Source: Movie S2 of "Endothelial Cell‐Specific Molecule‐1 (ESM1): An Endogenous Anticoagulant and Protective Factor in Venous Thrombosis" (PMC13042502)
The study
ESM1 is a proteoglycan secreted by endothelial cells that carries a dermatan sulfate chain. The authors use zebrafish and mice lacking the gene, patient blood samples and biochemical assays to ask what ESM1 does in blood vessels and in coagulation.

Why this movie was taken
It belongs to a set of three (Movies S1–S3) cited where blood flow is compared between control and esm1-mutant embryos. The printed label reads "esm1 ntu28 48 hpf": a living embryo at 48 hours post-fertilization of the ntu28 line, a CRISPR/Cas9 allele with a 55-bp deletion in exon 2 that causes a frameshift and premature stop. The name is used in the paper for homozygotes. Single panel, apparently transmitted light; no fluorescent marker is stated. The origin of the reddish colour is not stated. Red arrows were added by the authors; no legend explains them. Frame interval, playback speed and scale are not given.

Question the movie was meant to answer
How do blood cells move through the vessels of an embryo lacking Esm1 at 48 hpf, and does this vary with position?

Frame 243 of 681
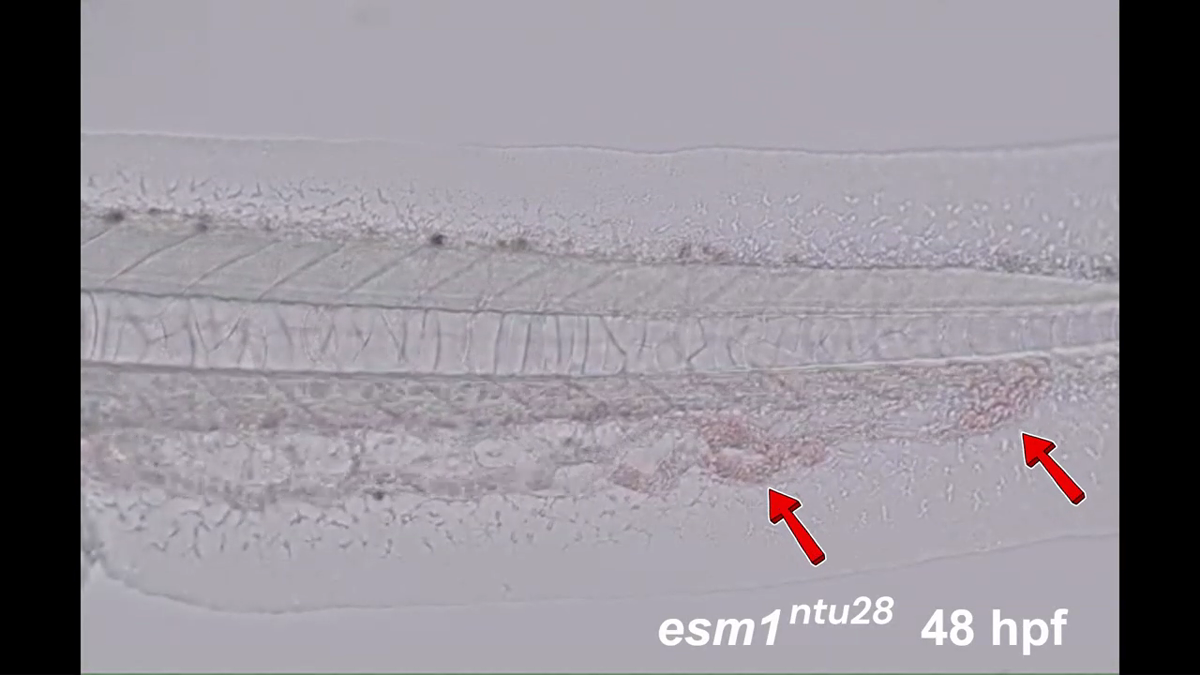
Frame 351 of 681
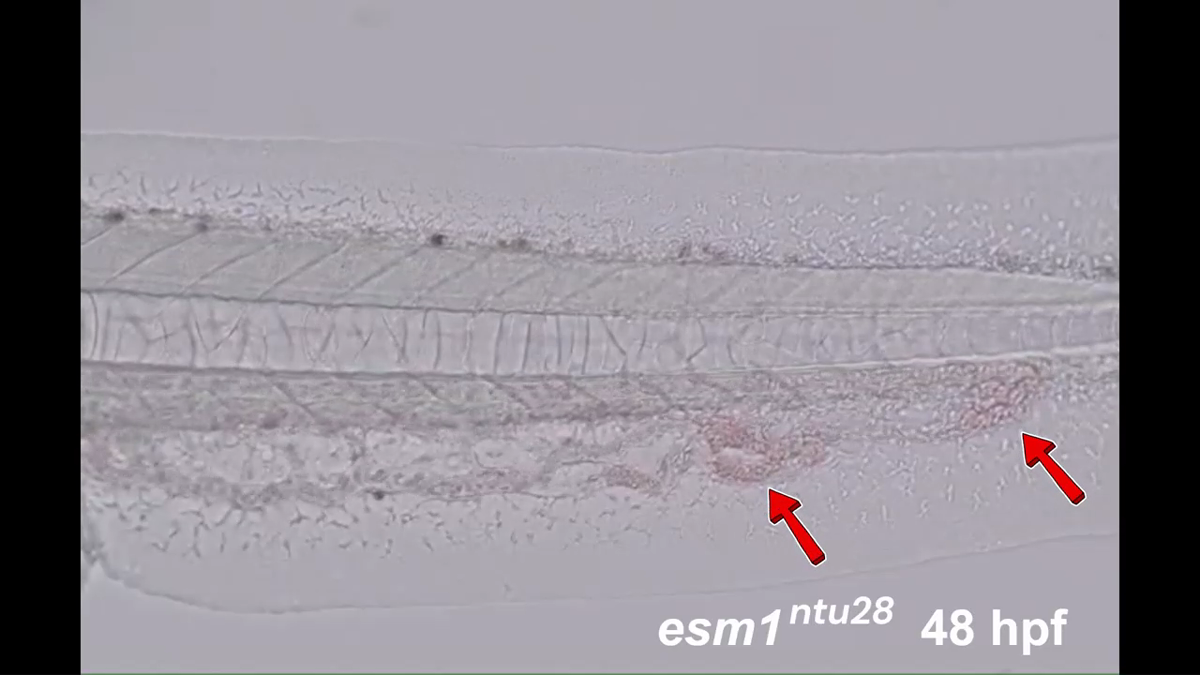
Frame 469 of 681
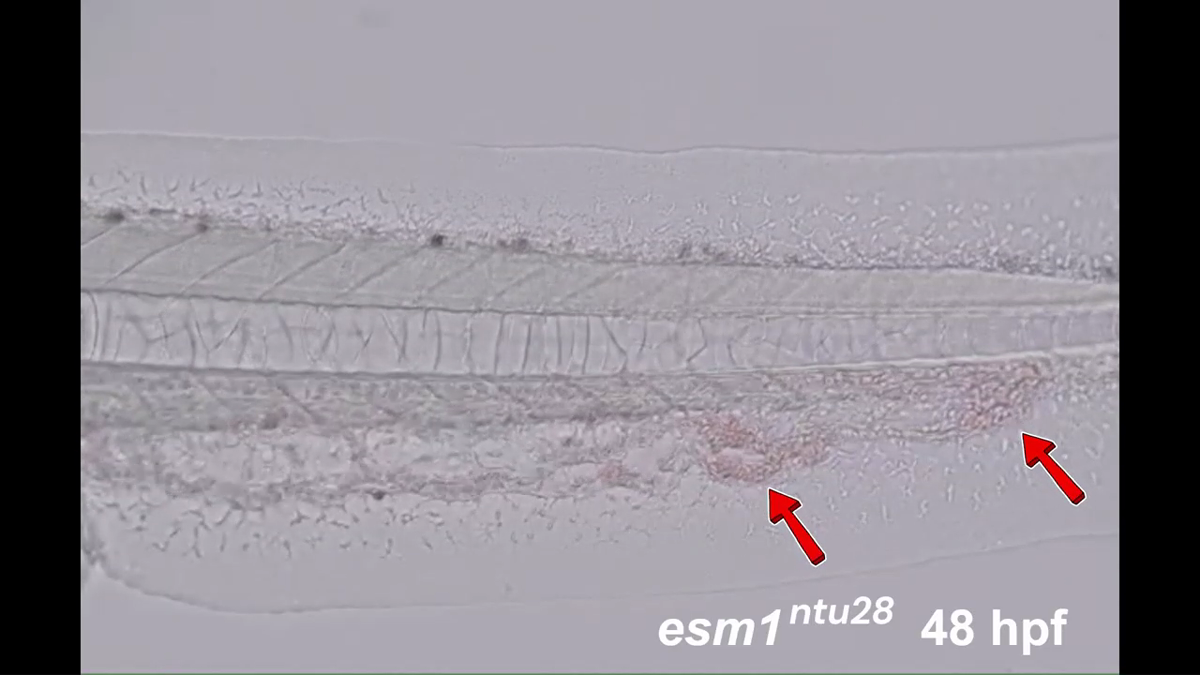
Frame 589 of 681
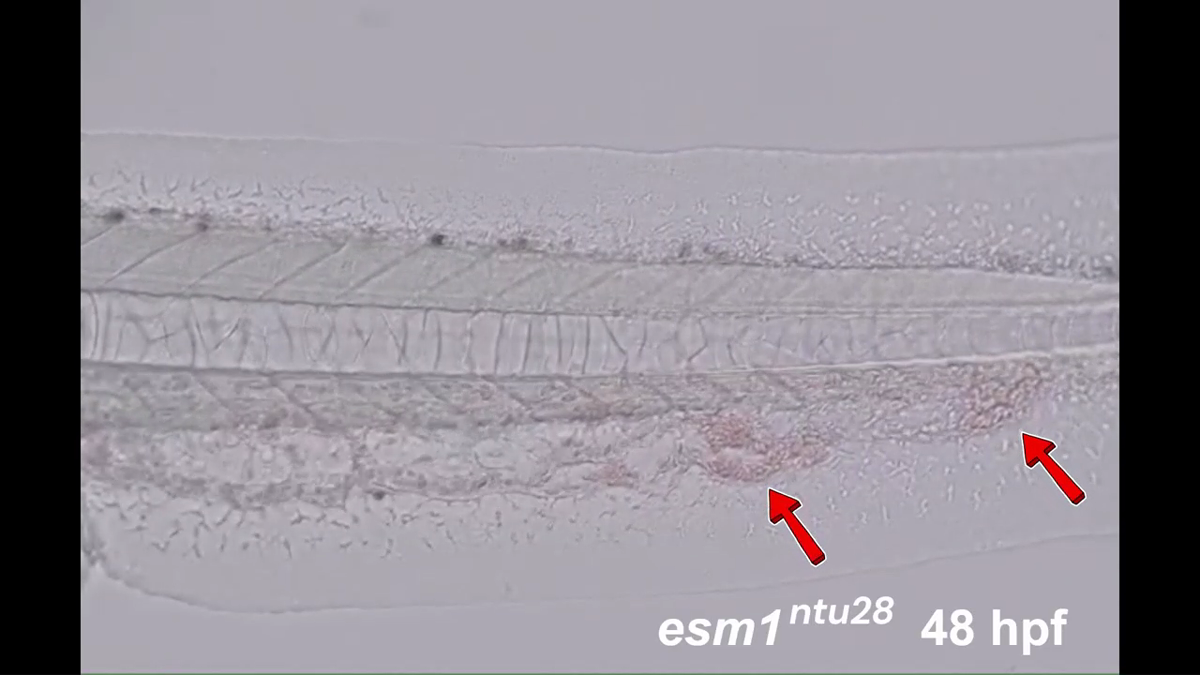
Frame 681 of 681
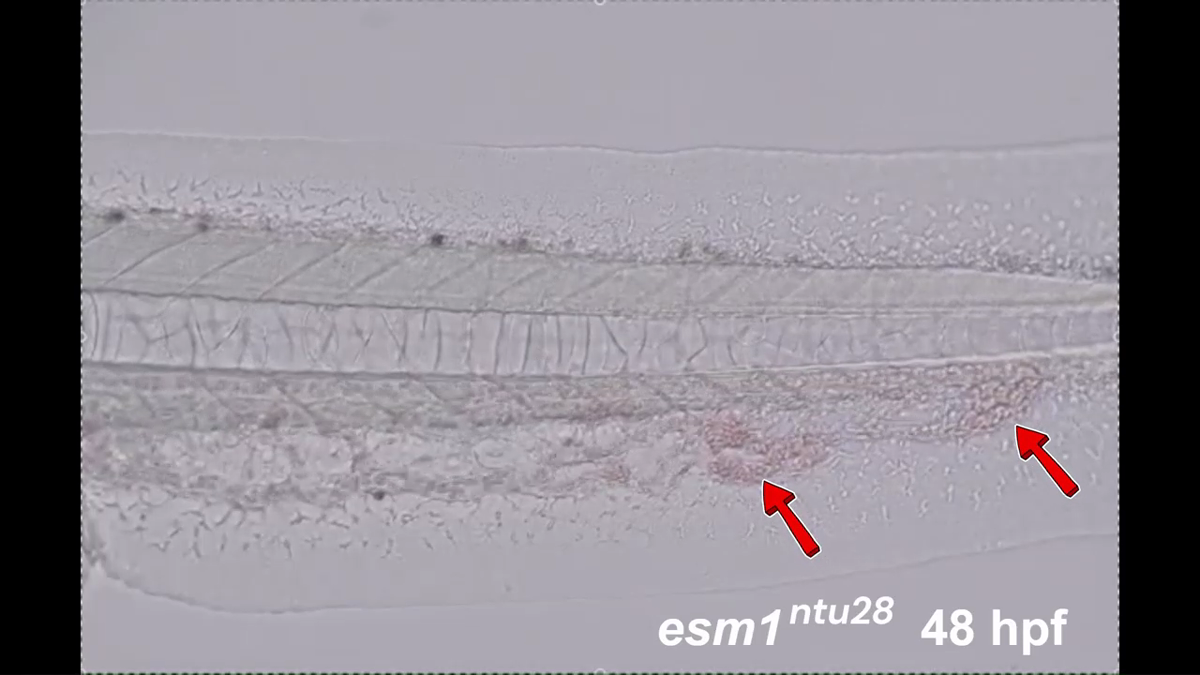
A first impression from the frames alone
One venous side branch plugs and reopens while the main loop keeps flowing. Frames: the small cluster loosens and stretches trunkward from about frame 290. Quick flow in the branch ahead of it almost ceases by about frame 330. Cells at the front edge move again from about frame 570, and cells stream past a smaller residual clump from about frame 600. The artery and ventral vein show no obvious slowing. Inference: this is a reversible obstruction, unlike the two arrowed patches, which never clear. A weakly cohesive erythrocyte aggregate could do this, as could a thrombus that gave way or cells jammed at a narrow junction. Established knowledge: erythrocyte clumps that migrate or break off before larger ones lodge are reported in smarca5 mutants (PMC8594921).

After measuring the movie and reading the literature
Creeping blood clump stops a vein side branch
In one 48-hour zebrafish embryo lacking Esm1, a clump of red blood cells crept into a small vein junction as flow in one side branch nearly stopped, and flow later partly returned while the branch's first inlet stayed still, probably by way of the channel the clump had left.

What is missing comes first. This is one event in one embryo, found in one of three movies. Vessel walls, fibrin and thrombocytes are unlabelled, so its cause is untested. A correlation test of which inlet feeds the branch was uninformative, because its positive control failed. No dark cell could be followed all the way along the proposed new route.

The tail veins at 48 hours form a net of small channels. Two large red patches, arrowed by the authors, keep nearly the same red area throughout. Just trunkward lies a smaller unmarked clump that changes. At first it fills one arm of the net, and that arm is nearly still. Beside it a small island splits the flow. Its lower limb is fed by a short cross-connection, where streaks of cells run on unbroken into the limb at about 2 pixels per frame.

From about frame 245 the clump slides into the junction. Streaks in the cross-connection end, and the limb's motion index falls from 4.63 (10 blocks of frames) to 1.07 (13 blocks), without overlap. It is a near-stop: cells still creep at 0.12-0.25 pixels per frame. The upper limb goes on at 6.83 then 6.05, so drift or focus does not explain it. The vein just downstream does decline in motion and in cell passages, so the first reader's 'no slowing' is not secure there.

From about frame 600 the limb moves again, at 3.16, seen for only 81 frames. The cross-connection stays still. The arm behind the clump speeds up to 1.12 pixels per frame, and one pale front travels roughly unbroken along the arm, beneath the clump and into the limb. A change of inlet is therefore likely, not shown; some cells may simply be shed from the clump.

The event is absent from the control and from the second mutant allele, one embryo each; a faint thread in the control also varies. This cannot tie the event to Esm1. Cohering cells, a yielding clot, and passive packing in a quiet pocket all remain open.

The paper reports slower flow, red-cell accumulation and occlusion, citing these movies; I found no stop and return in the passages, Figures 4-6 or the supplement text. In smarca5 mutants, clumps in the same plexus migrate or break off before larger ones lodge. What is added is one branch-level stop and partial return, timed against one clump. Labelled cells and walls in mutants and siblings, with and without a thrombin inhibitor, would test cause and frequency.

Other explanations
1. Passive packing in a low-pressure arm of an immature plexus, shifting with small pressure changes, no cohesion. For: arm nearly still from the start, gradual release, red-cell pooling in this plexus in slc39a5-deficient embryos (abstract only), downstream vein motion also drifts down. Against: no pool in the one control. 0.4, as the reason for the clump.
2. Fibrin or thrombocyte thrombus that gave way. For: paper's coagulation data. Against: clump deforms and sheds cells; no label. 0.2.
3. Wall change (pillar, pruning, endothelial closure). For: normal remodelling of this plexus. Against: red cells occupy the junction as flow ends. Lumen not labelled, so not excluded. 0.1.
4. Focus, drift or compression. Against: parallel limb in the same frames stays at 6.05-6.83, drift at most 0.5 px. Brief motion peaks near frames 80, 290, 525 and 645 also occur in avascular tissue and are global. 0.03.

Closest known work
Nearest, opened in passages: PMC8594921. smarca5 mutants: red-cell clumps in the caudal vein plexus from about 40 hpf 'migrate or break off under blood flow' early and larger ones lodge; argatroban partly prevents them. Same: tissue, age, mobile clumps that can break off. Differs: gene; the passages do not describe branch flow stopping and returning; its videos were not seen. What is left as new: one branch-level stop and partial return timed against one clump, in an esm1 mutant.
PMC10706262 (opened, passages): normal wall remodelling of this plexus by pillars and meshes.
PMC5054008 (opened, no keyword match for plug, clog or block): red-cell motion in the normal plexus.
Abstracts only: PMC9204343 (plugged mouse brain capillaries recanalise), PMC7653363 (plexus red-cell pooling with slc39a5 loss), PMC5355999 (aggregates at an in vitro bifurcation).

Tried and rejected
Lagged correlation to identify the limb's inlet: positive control failed, so uninformative. Following single cells from arm to limb after the return: 0 complete dark tracks. Frame rate from arterial pulsation: peaks at 5, 7.5, 10 and 15 frames look like video cadence; no time calibration claimed. Control kymographs alias, so only motion maps are used there. Redness is coarse from colour subsampling and is support only. Reopening of the same inlet: disfavoured, since no streaks return to the cross-connection. My earlier statement that cells were seen to pass from the arm into the limb was too strong and is withdrawn.

